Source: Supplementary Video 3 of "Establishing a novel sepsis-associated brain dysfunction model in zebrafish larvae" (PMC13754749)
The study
The authors inject lipopolysaccharide (LPS, a bacterial endotoxin) into the peritoneal cavity of 5-day-old zebrafish larvae as a model of sepsis, and examine the intestine and brain 24 h later.

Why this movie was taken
It belongs to a set of four recordings of the intestine of typical larvae, one per condition: control (injected with purified water) and 0.5, 1 and 2 μg LPS per mg body weight. This one should be 1 μg/mg, at 6 days post-fertilization. After injection, larvae were kept in Nile Red (50 ng/mL) for 24 h for separate intestinal fluorescence imaging. This movie looks like a single-panel colour brightfield view, with no fluorescence evident; natural pigment is visible. Strain is not stated for this clip. Frame interval, duration and scale are not given; there is no clock or scale bar. The file has 1958 frames.

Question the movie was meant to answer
What movements does the intestine make in a larva given this LPS dose?

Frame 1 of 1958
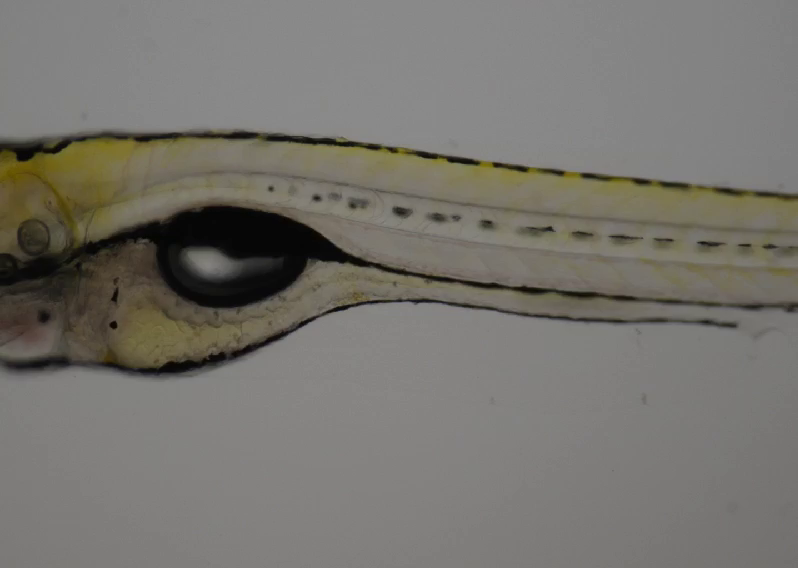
The larval gut is a simple tube: a wide intestinal bulb beneath the swim bladder narrows into the mid- and posterior intestine, which runs below the trunk muscle to the vent. Its epithelium absorbs nutrients and separates luminal microbes from the tissue. Outside it, smooth muscle contracts under the control of enteric neurons, with pacemaking by interstitial cells of Cajal developing around this age. In healthy larvae of this stage, waves typically travel toward the head in the bulb region, mixing its contents, and toward the vent farther back. LPS triggers innate inflammatory signalling, and in other vertebrates that can weaken or disorganise gut movements, so the recording asks what motility remains a day after a presumed 1 μg/mg dose.

This larva keeps its basic body organisation: the swim bladder is inflated, the notochord and muscle segments are clear, and the ventral outline shows no gross swelling. The bulb wall has scalloped contours, probably epithelial folds, beside yellowish material that could be bile-tinted contents or, less likely at this age, residual yolk. The posterior intestine is slender, without obvious distension. One frame cannot separate a resting fold from a contraction, nor show whether LPS has altered motility; that needs the wall's movement over time.

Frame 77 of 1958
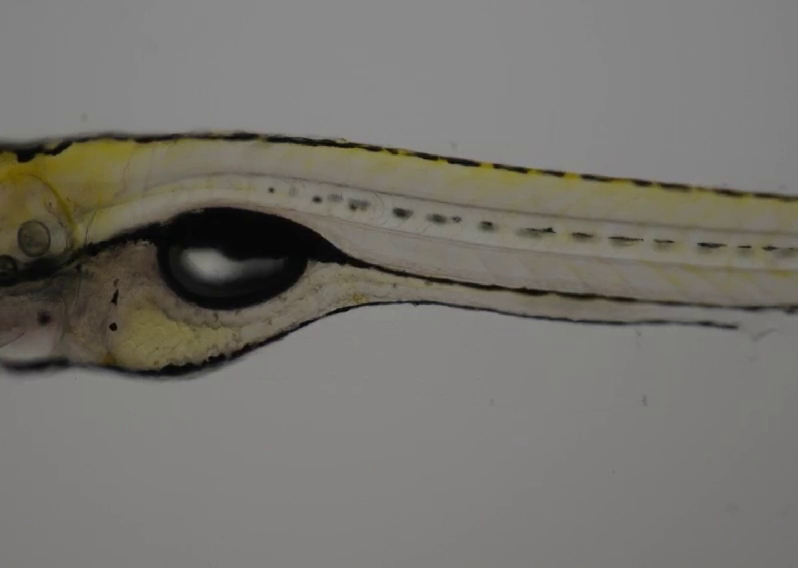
A wave of wall movement is travelling headward along the intestinal bulb at this presumed LPS dose, so its smooth muscle is not only active but still contracts in sequence. The folds beneath the middle of the swim bladder are drawn headward by about 4% of the swim bladder's length, while those nearer its rear end swing back tailward, and the line between the two moves toward the head. The lining behind looks paler and smoother. The whole larva sinks very slightly, but its ear, swim bladder and liver-edge pigment cells move together, so the sliding of the folds relative to them is local to the gut.

Folds that part in opposite directions probably mark a ring of circular muscle shortening between them, although the ring itself is not resolved. The direction fits the retrograde waves expected in the bulb, which mix rather than empty it. The yellowish material hardly moves yet: its rear margin stays almost where it began, so the wave has not reached the front of the bulb. Farther back, the gut outline shows no clear narrowing or bulge.

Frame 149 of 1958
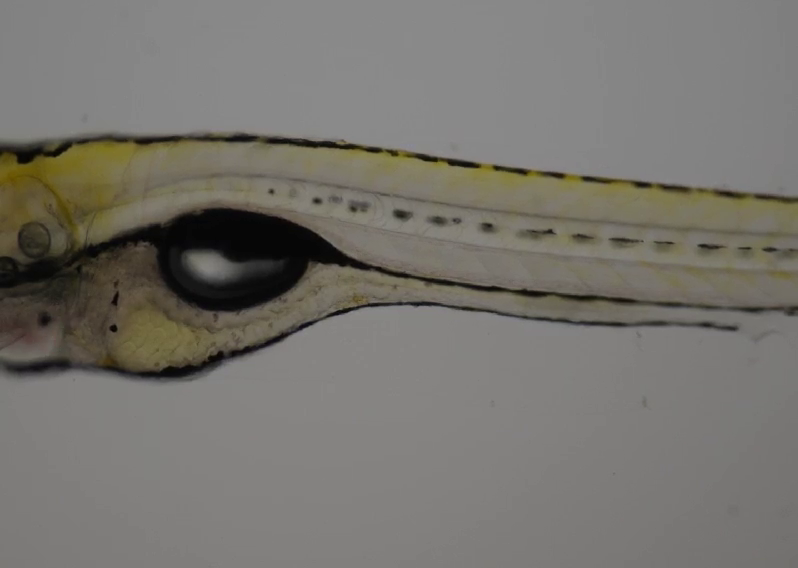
The headward wave now reaches the front of the intestinal bulb and gathers the yellowish material toward the head. The material's rear margin holds at first and then draws forward mainly in the second half of the interval, by about 12% of the swim bladder's length, leaving a compact mass crossed by folds near the liver. The folds just behind it shift headward with it, while those farther back have already begun to return tailward, and the ear and swim bladder keep their relation to the body.

This is the same wave that was under the middle of the swim bladder in the last interval, so the wall movement is propagating from the tail end of the bulb to its head end. Circular muscle shortening in sequence would produce it, probably as the retrograde mixing wave of the larval bulb. Moving this freely, the material is more likely luminal contents than yolk, although the tinted wall may be carried along with them. The mid- and posterior intestine show no clear bulge or narrowing of their outline, so nothing is yet seen being carried toward the vent.

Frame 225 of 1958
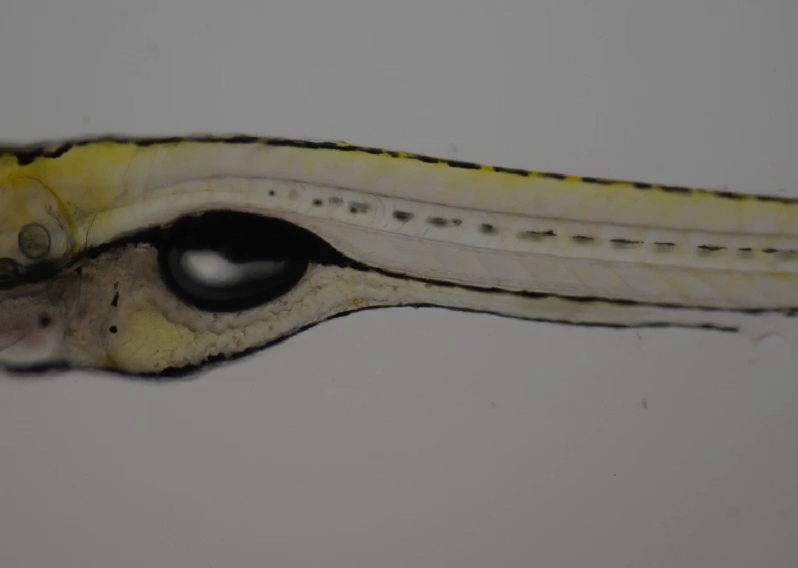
The bulb reaches its most gathered shape and the trailing edge of the headward wave follows. The yellowish material draws forward a little more, by about 4% of the swim bladder's length, and then stays compact near the liver. Beneath the swim bladder the folds that had been pulled headward now slide back toward the tail, and the fairly smooth lining there becomes bumpy again. The swim bladder and pigment cells do not share this movement, so it belongs to the gut wall.

The return begins at the tail end and spreads headward, as expected if circular muscle relaxes in the same order in which it shortened. The deeper folds are therefore probably the relaxed epithelium taking back its resting shape, and the smoother lining seen before them the stretched or compressed state during the wave. The contents lag behind, still held at the head end while the rear of the bulb has already eased.

The mid- and posterior intestine remain slender, with no clear bulge. A pause between waves is a normal part of gut motility, so this quiet stretch is not a sign of LPS-induced slowing.

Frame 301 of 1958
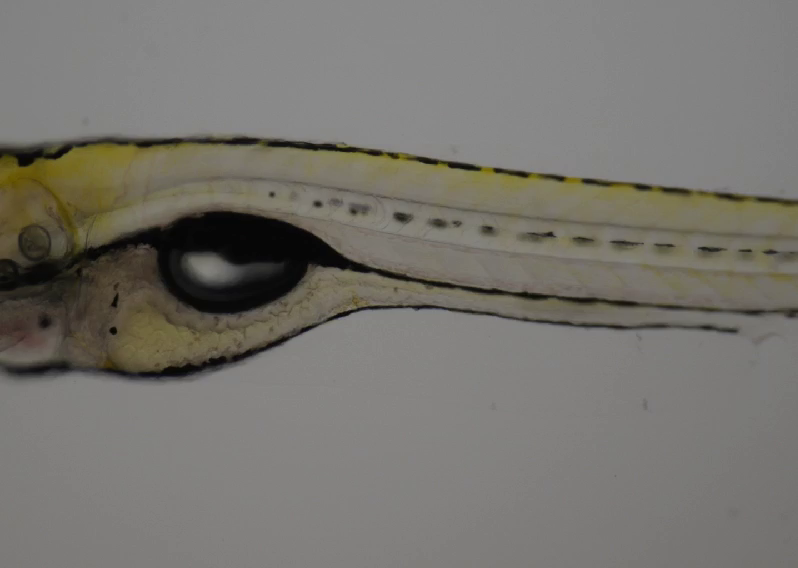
The bulb releases its contents at the head end while a new headward wave starts at its tail end. The yellowish material holds its compact shape at first, then its rear margin spreads tailward, mostly late in the interval and by about 6% of the swim bladder's length. At the same time the folds beneath the rear end of the swim bladder, where the bulb narrows into the intestine, are pulled headward by about 5% of that length. The swim bladder and pigment cells do not move with either part, and focus change alone would not shift folds in opposite directions at the two ends of the bulb.

Circular muscle at the front has probably eased, so that contents settle back into the rear of the bulb. This is the return phase that a mixing cycle needs. The fresh pull behind it shows that the next wave begins at the junction of bulb and intestine, before the contents have finished returning. One full sequence of gathering and release has now been seen, and the bulb is entering a second. The mid- and posterior intestine again show no clear bulge or narrowing.

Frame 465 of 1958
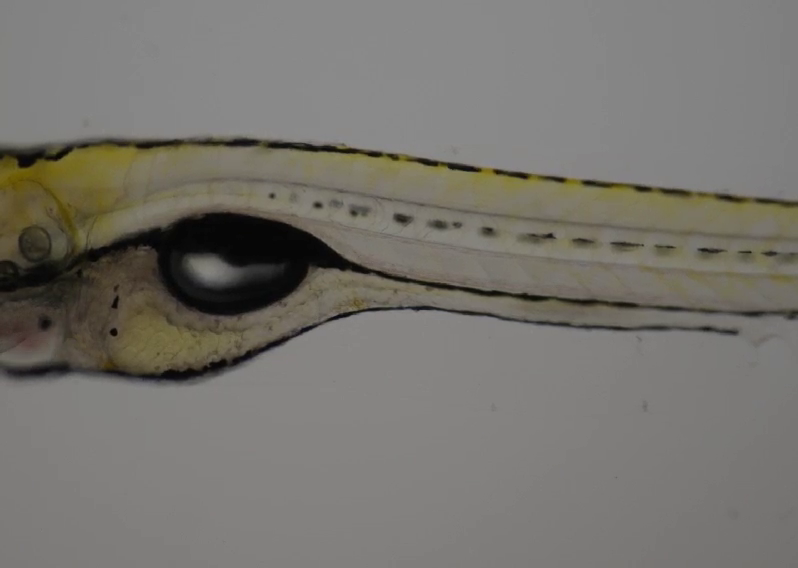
The second headward wave sweeps along the rear half of the bulb while the contents at the front go on spreading back toward the tail. The folds at the bulb's narrow end first complete their pull headward and then swing back, and the pull passes forward to the folds beneath the middle of the swim bladder by the end of the interval. The lining behind it turns paler and smoother. Meanwhile the yellowish material lengthens along the belly wall, its rear margin moving tailward by about 11% of the swim bladder's length to reach nearly the position it had at the start of the recording.

Contents therefore flow back into the rear of the bulb just as the next contraction advances to meet them, an arrangement that would stir fluid to and fro. The ring of circular muscle is still inferred from folds moving apart on either side. The whole larva jerks very slightly once, past mid-interval, too little to account for the wave. Gathering at the head end has not yet begun again. No clear bulge travels along the mid- or posterior intestine.

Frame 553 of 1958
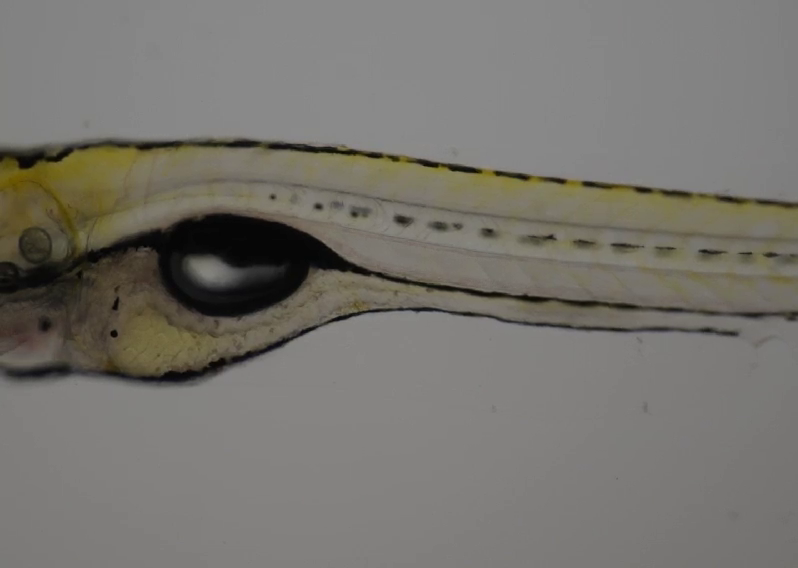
The second headward wave reaches the front half of the bulb and gathers the yellowish contents. The material begins spread along the belly wall, and its rear margin then draws headward steadily through the interval, by about 9% of the swim bladder's length, leaving a rounder mass near the liver. The folds in front of the wave move headward with it, while the paler lining under the rear of the swim bladder is already sliding back toward the tail.

This repeats the order of the first wave: a pull that starts where the bulb narrows, passes forward beneath the swim bladder, and compresses the contents only when it arrives at the head end. Repetition at the same place and in the same direction favours coordinated retrograde contraction of circular muscle over passive settling or folds turning through focus.

A small step also begins to form in the ventral outline of the mid-intestine, a little less than halfway from the swim bladder to the vent. It could be the start of a local swelling of the gut, but it is still too slight to tell from a small tilt of the body.

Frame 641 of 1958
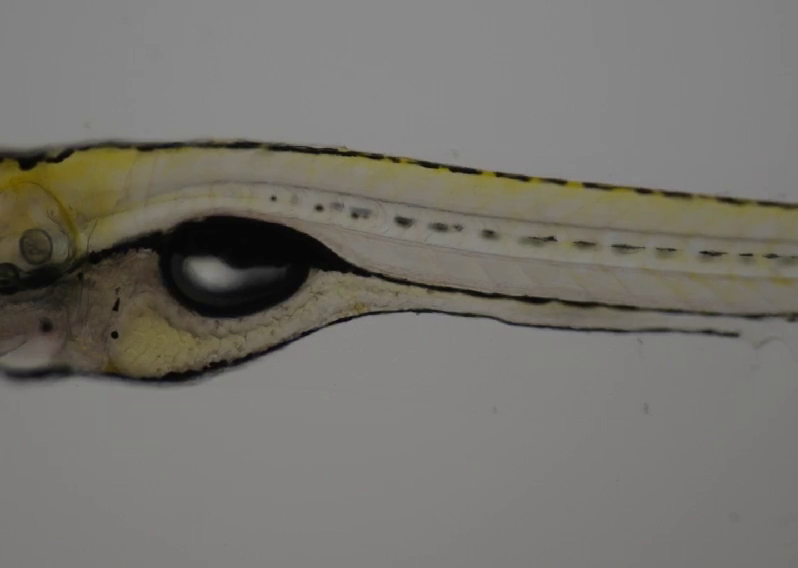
The second headward wave finishes gathering the bulb's contents, and the wall behind it relaxes. The rear margin of the yellowish mass retreats headward by a further 7% of the swim bladder's length and becomes stepped and concave, with only a thin tail left along the belly wall. Beneath the swim bladder the folds return tailward and coarsen, as they did after the first wave. Shortening at the head end with relaxation behind it explains both changes, so the direction here is the same as before.

The ventral outline of the mid-intestine, not quite halfway from the swim bladder to the vent, gains a clearer step. The gut bulges outward there by about a twentieth of its depth, while the trunk muscle above keeps its position, so this is a local change in the gut. A small amount of fluid pushed up against a relaxed segment would probably produce it, with circular muscle shortening on its headward side. It has not yet moved, and whether it becomes a wave toward the vent cannot be told from this interval.

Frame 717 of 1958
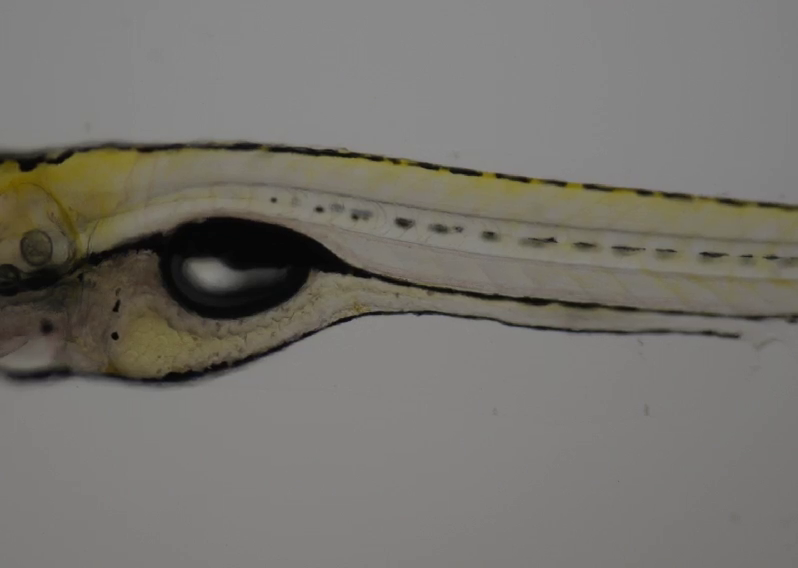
A third headward wave starts where the bulb narrows into the intestine, and the contents at the front end ease rather than gather. The folds beneath and just behind the rear of the swim bladder are pulled headward by about 2-3% of its length, most strongly in the second half. The yellowish mass keeps its compact form with only a slight tailward settling of its rear margin, and rounder folds reappear across it as the wall relaxes after the previous wave.

The wave begins about as long after the second as the second did after the first, roughly 420 frames, so the bulb is working rhythmically. A regular interval fits pacing by muscle and interstitial cells with enteric neurons shaping each contraction, although this movie does not show which sets the rate.

In the mid-intestine the outward step spreads toward the vent, from just under halfway to about six-tenths of the way from the swim bladder. A bulge that changes place along the gut while the trunk above it holds its shape is not posture. It is probably fluid carried by a contraction wave in the opposite direction to those of the bulb.

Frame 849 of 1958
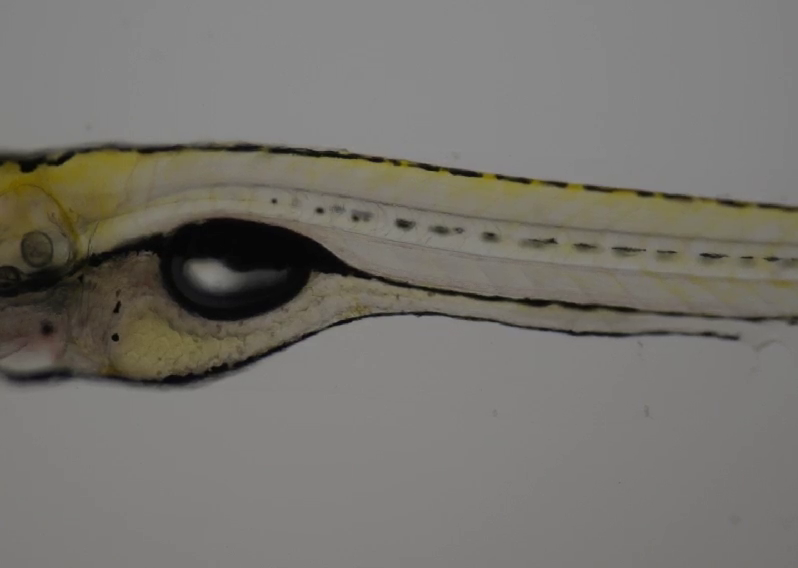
The bulb releases its contents tailward while the third headward wave advances to meet them. The yellowish mass changes little at first and then, in the second half of the interval, lengthens along the belly wall by about 8% of the swim bladder's length. Over the same time the pull on the wall passes from the narrow rear end of the bulb to the folds beneath the middle of the swim bladder, with paler lining behind it. This repeats the order seen before the second gathering: contents return to the rear as the next contraction comes forward.

Circular muscle at the head end has probably relaxed, allowing the refill. Gathering, release and a new wave now recur in the same order, so the bulb is cycling.

In the intestine behind, the outward bulge strengthens to nearly a tenth of the gut's depth about six-tenths of the way to the vent, and its leading edge moves on. The gut is therefore moving in two directions at once: headward in the bulb, which would mix, and ventward farther back, which would propel. No solid contents are seen to move within the bulge, so transport is inferred from its shape.

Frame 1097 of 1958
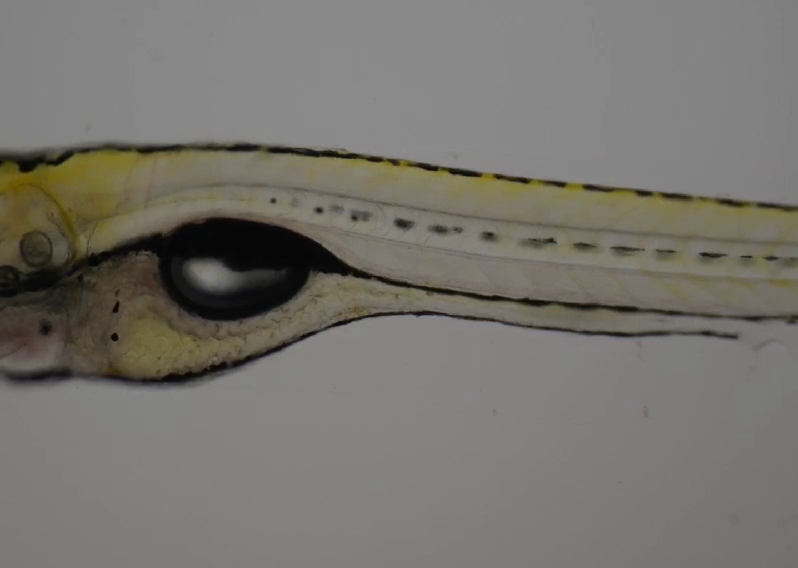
The third headward wave reaches the front of the bulb and gathers the contents only partly, and a fourth wave begins at the rear late in the interval. The yellowish wedge shortens by about 7% of the swim bladder's length up to shortly before the end, then starts to ease back. This is less than half the shift produced by the first wave. Folds beneath the swim bladder become smoother as the wave passes and coarser after it. The weaker effect could mean less forceful shortening, or a wave that fades before the head end; fuller contents or a slight change of view could also reduce it.

The bulge in the intestine meanwhile travels toward the vent, from about six-tenths to about three-quarters of the way from the swim bladder, and reaches nearly a tenth of the gut's depth. The segment it has left returns to its earlier outline. A swelling that advances while the gut behind it recovers is what a propulsive wave with some fluid ahead of it would look like. Ventward propulsion is therefore present at this presumed LPS dose, though a contracting ring is not resolved directly.

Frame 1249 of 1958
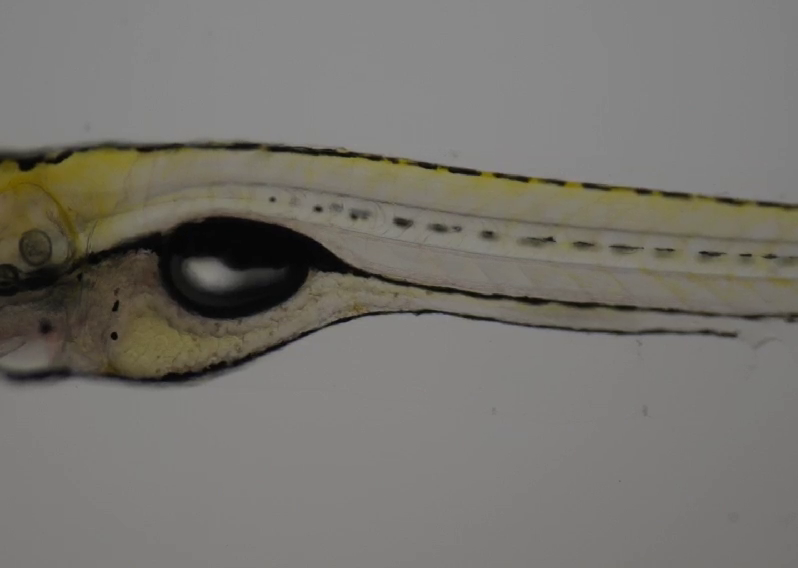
The fourth headward wave runs along the rear half of the bulb while the contents at the front spread a little tailward. The folds at the narrow end are pulled headward early, by about 3% of the swim bladder's length, then swing back as the movement passes to the middle of the swim bladder by the end of the interval. The yellowish material lengthens slightly in the first part and then holds, so this is the refill phase rather than a gathering.

The wave follows the third by about the same interval as before. The bulb's rhythm has not slowed over these four waves, but the pull on the wall is smaller than in the second, and the wave is faint near the head end.

Near the vent, the travelling bulge moves from about three-quarters to more than eight-tenths of the way from the swim bladder and starts to flatten. Well behind it, less than halfway along, the gut begins to swell again. A second ventward wave is therefore probably starting as the first fades, at longer intervals than the waves of the bulb.

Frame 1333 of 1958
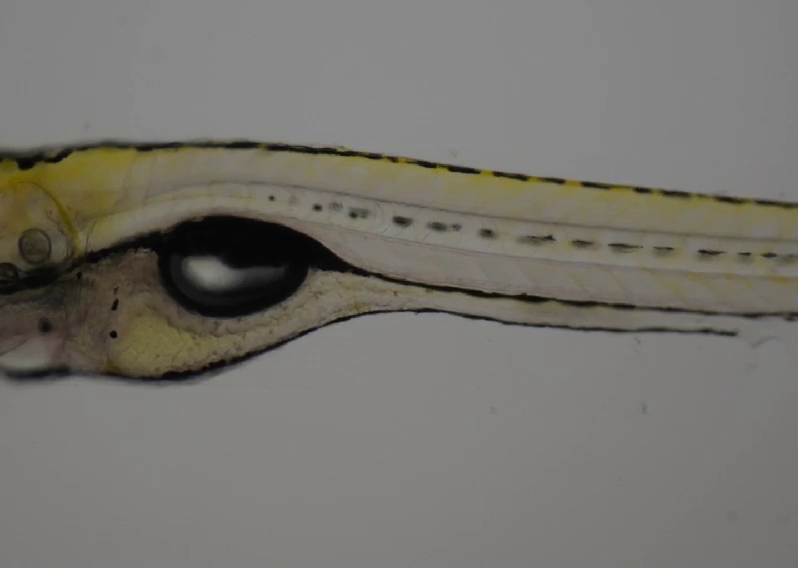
The bulb is quieter, with the fourth headward wave fading as it nears the head end. The folds beneath the middle of the swim bladder shift headward only faintly, and the yellowish wedge shortens by no more than 2% of the swim bladder's length, although its upper edge becomes more uneven with coarser lining above it. The wall at the bulb's narrow rear end settles back toward the tail. Weak shortening of circular muscle would explain this, but so small a change could also come from folds turning through focus.

The main event is now in the mid-intestine. A second outward bulge grows a little less than halfway from the swim bladder to the vent, where the first one also began, while the first flattens out close to the vent. The bulge reaches about a twentieth of the gut's depth, and the dorsal edge of the gut and the trunk muscle do not share it, so it is a change in the gut rather than in posture. Repetition from the same place suggests that a ventward contraction is launched there. The old step has smoothed because the swelling moved on.

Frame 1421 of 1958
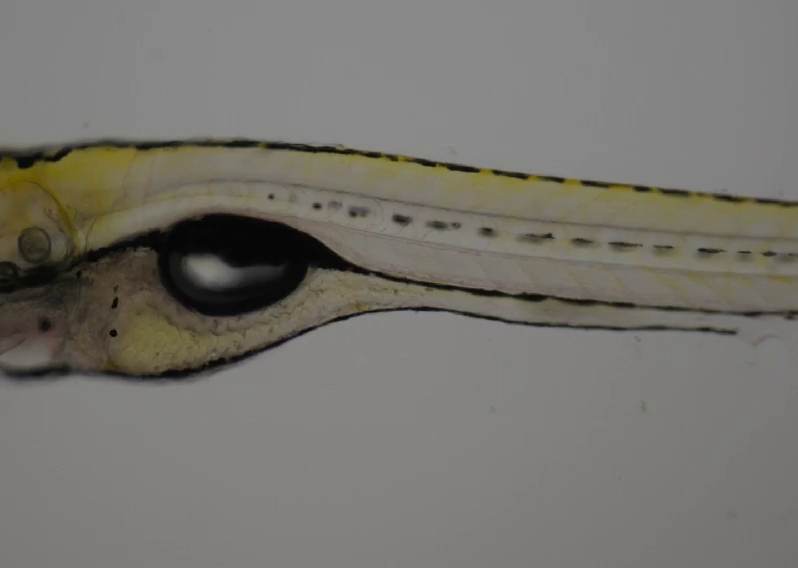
The mid-intestine carries its second bulge toward the vent while the bulb makes only a small movement. The outward swelling grows to nearly a tenth of the gut's depth and its front edge moves to about halfway between the swim bladder and the vent, with the outline ahead of it still flat. Circular muscle shortening on the headward side, pushing fluid into a relaxed segment, would probably produce such a moving swelling; neither the ring nor solid contents can be seen. The trunk rises very slightly as a whole, which cannot move a bulge along the gut.

In the bulb the yellowish material draws headward by only about 2% of the swim bladder's length, ending near the liver with a thin tail along the belly wall and finely wrinkled lining above it. This is probably the weak remainder of the fourth wave arriving at the head end, although focus could contribute at this size. The gut's most visible work has thus moved from mixing at the front to propulsion farther back, without the bulb having stopped.

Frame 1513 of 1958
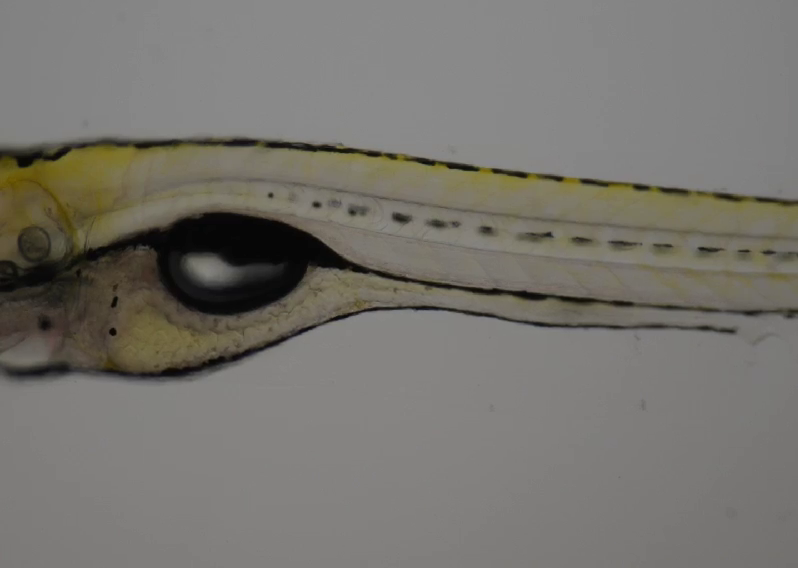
The bulb rests while the second ventward wave advances through the middle of the intestine. The yellowish material keeps its place near the liver, its rear margin shifting by no more than 2% of the swim bladder's length, and the folds beneath the swim bladder change little. A rounder, scalloped surface appears late, which relaxed epithelium would show, but with so little displacement a slight focus change could do the same. No new headward pull is seen at the bulb's rear end, so this is a pause between waves.

Behind it, the outward bulge passes the midpoint between the swim bladder and the vent and swells to about a tenth of the gut's depth, the largest so far. The segment it occupied earlier flattens as it leaves. The bulge advances by a few percent of the distance to the vent in this interval, a slow, steady progress through a gut whose trunk muscle stays still.

Contractile activity is thus continuing at this presumed dose even when the bulb is quiet. Judging the whole gut by the bulb alone would have missed it.

